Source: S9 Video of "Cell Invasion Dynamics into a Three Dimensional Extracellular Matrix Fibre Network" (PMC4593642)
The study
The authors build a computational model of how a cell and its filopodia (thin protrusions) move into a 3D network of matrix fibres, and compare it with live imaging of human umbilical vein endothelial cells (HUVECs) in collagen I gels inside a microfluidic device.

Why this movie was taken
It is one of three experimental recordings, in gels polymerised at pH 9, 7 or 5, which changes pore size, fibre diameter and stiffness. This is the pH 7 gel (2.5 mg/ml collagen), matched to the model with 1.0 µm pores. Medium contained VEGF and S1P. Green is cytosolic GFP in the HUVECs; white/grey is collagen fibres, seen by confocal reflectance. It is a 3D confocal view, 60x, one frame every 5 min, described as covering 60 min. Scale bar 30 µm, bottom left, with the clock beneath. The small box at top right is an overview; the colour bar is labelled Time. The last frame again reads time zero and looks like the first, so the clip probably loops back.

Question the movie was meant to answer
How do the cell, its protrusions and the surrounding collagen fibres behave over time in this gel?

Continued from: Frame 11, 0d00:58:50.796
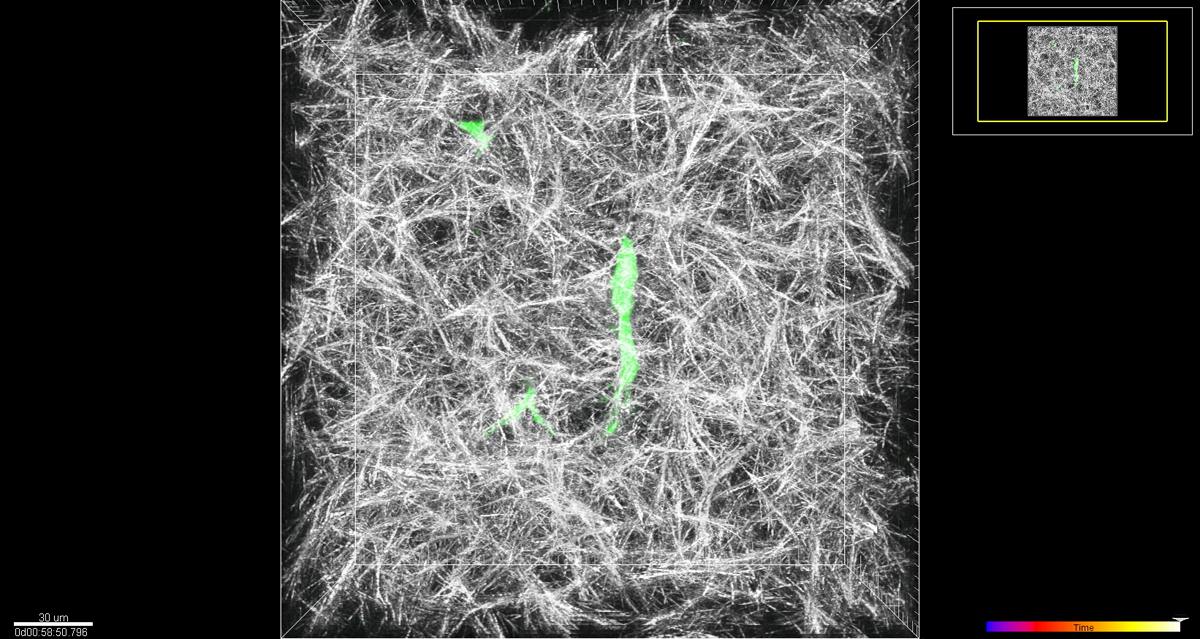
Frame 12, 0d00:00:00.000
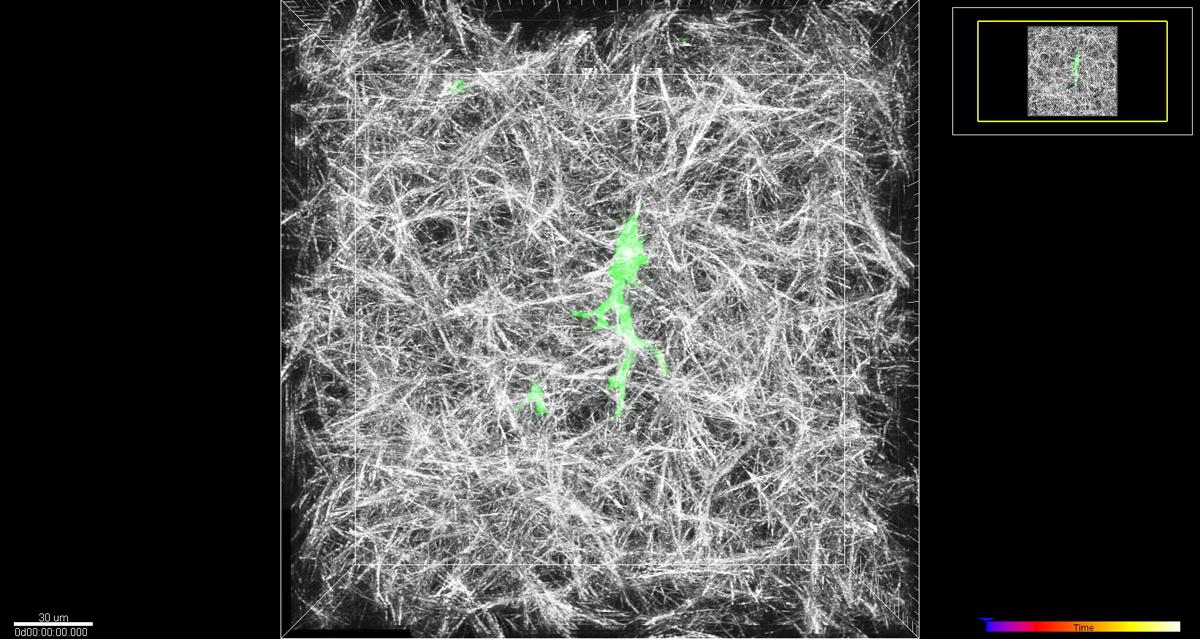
The HUVEC has not regrown its arms: the clock has returned to zero and the original cell shape is back, so this is the recording restarting, not a biological reversal.

Comparing start with end shows a modest net advance. By 59 min the rear tip lay about 8–11 µm nearer the branched end, the widest part of the body had shifted roughly 6 µm the same way, and the farthest tip had gained about 7 µm. The gel as a whole drifted by less than 0.3 µm, so drift does not explain this. The body also narrowed from about 14 to 10.5 µm, so without a nuclear marker, reshaping may account for part of its shift.

Probably, actin-driven probing secured some adhesions ahead while actomyosin retracted the tail and side arms, turning a branched cell into a streamlined one.

The strands beside the branch region, which had moved by about 0.6 µm early on, end only about 0.3 µm from where they began, so most of that deformation was elastic. Fibres behind the rear lie about 0.5 µm farther back, away from the cell, as expected if the cell had been pulling them inward before its tail let go. Wider, lasting collagen remodelling is not evident.

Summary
This HUVEC moves through collagen I by trial and error, extending several arms, keeping few and later withdrawing its rear. Actin assembly probably pushes the arms out, integrins probably grip fibres, and actomyosin probably retracts arms and tail whose adhesions fail; none of these was labelled.

At 0 min the cell is branched and about 80 µm long. By 11 min one side arm has withdrawn and collagen beside the branch has shifted by about 0.6 µm. By 21 min two of its original side arms have largely gone, while its lowest arm has lengthened and splayed. By 32 min it is smoother and about 90 µm long, and at 37–43 min a thin tip extension brings it to about 95 µm while the tail thins and dims. The tail withdraws by 48 min, and by 53 min the cell is back near 80 µm, now unbranched apart from a faint parallel arm. At 59 min the old leading arm withdraws and the parallel arm takes over.

The rear ends about 8–11 µm forward and the widest body region about 6 µm forward. The final time-zero frame is the recording restarting.

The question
The movie answers this partly. It is clear for protrusions: they extend and retract within 5–10 min, most side arms are lost, and the main arm persists until 59 min (compare 0, 21, 37 and 53 min). Cell movement is modest: the widest part of the body creeps forward through the first 48 min, and the rear withdraws between 32 and 48 min. Without a nuclear marker, reshaping cannot be excluded. Collagen responds locally and weakly: fibres beside the cell move by about 0.2–0.9 µm as arms come and go, while the main bundles and pores keep their layout and much of the largest shift recovers. Brief pulls could be missed at 5 min or longer intervals, movement in depth is not seen in this projection, and thin filopodia may fall below GFP detection. One cell in one gel cannot show a pH effect.

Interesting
First, the cell lengthens to about 95 µm before its tail withdraws, then shortens. Front extension may build tension that pulls rear adhesions loose. In fast-moving cancer cells in 3D matrix, however, rear retraction is driven by RhoA activated where membrane tension is low (PMC6863396), so a contraction started at the rear is a real alternative. Confidence is low to moderate, since this is one cycle. Labelled paxillin and myosin, a membrane-tension probe and laser cutting of the leading arm would test whether tail release depends on front tension.

Second, the leading role passes to a parallel arm at 59 min while the old arm shrinks. Arms may compete for limited cytoplasm, membrane or actin regulators. In isolated HUVEC-derived cells, Rho activity is enriched in retractions and absent from protrusions (PMC11378911), so the two arms may differ in Rho activity. Confidence is low to moderate, because one arm swinging sideways could look similar. A membrane marker with a Rho sensor, and local Rac photoactivation in one arm, would show whether the other retracts.

Third, the largest collagen movement accompanies the loss of a side arm: by 11 min strands beside the branch have shifted together by about 0.6 µm, and by 59 min they lie only about 0.3 µm from their start. This fits release of stored, mostly elastic tension, and in endothelial sprouts matrix displacement also rises as protrusions retract (PMC6946139). Confidence is moderate that the fibres moved and low for the cause, since the neighbouring cell could have pulled them. Embedded beads imaged every few seconds, before and after myosin inhibition, would test it.

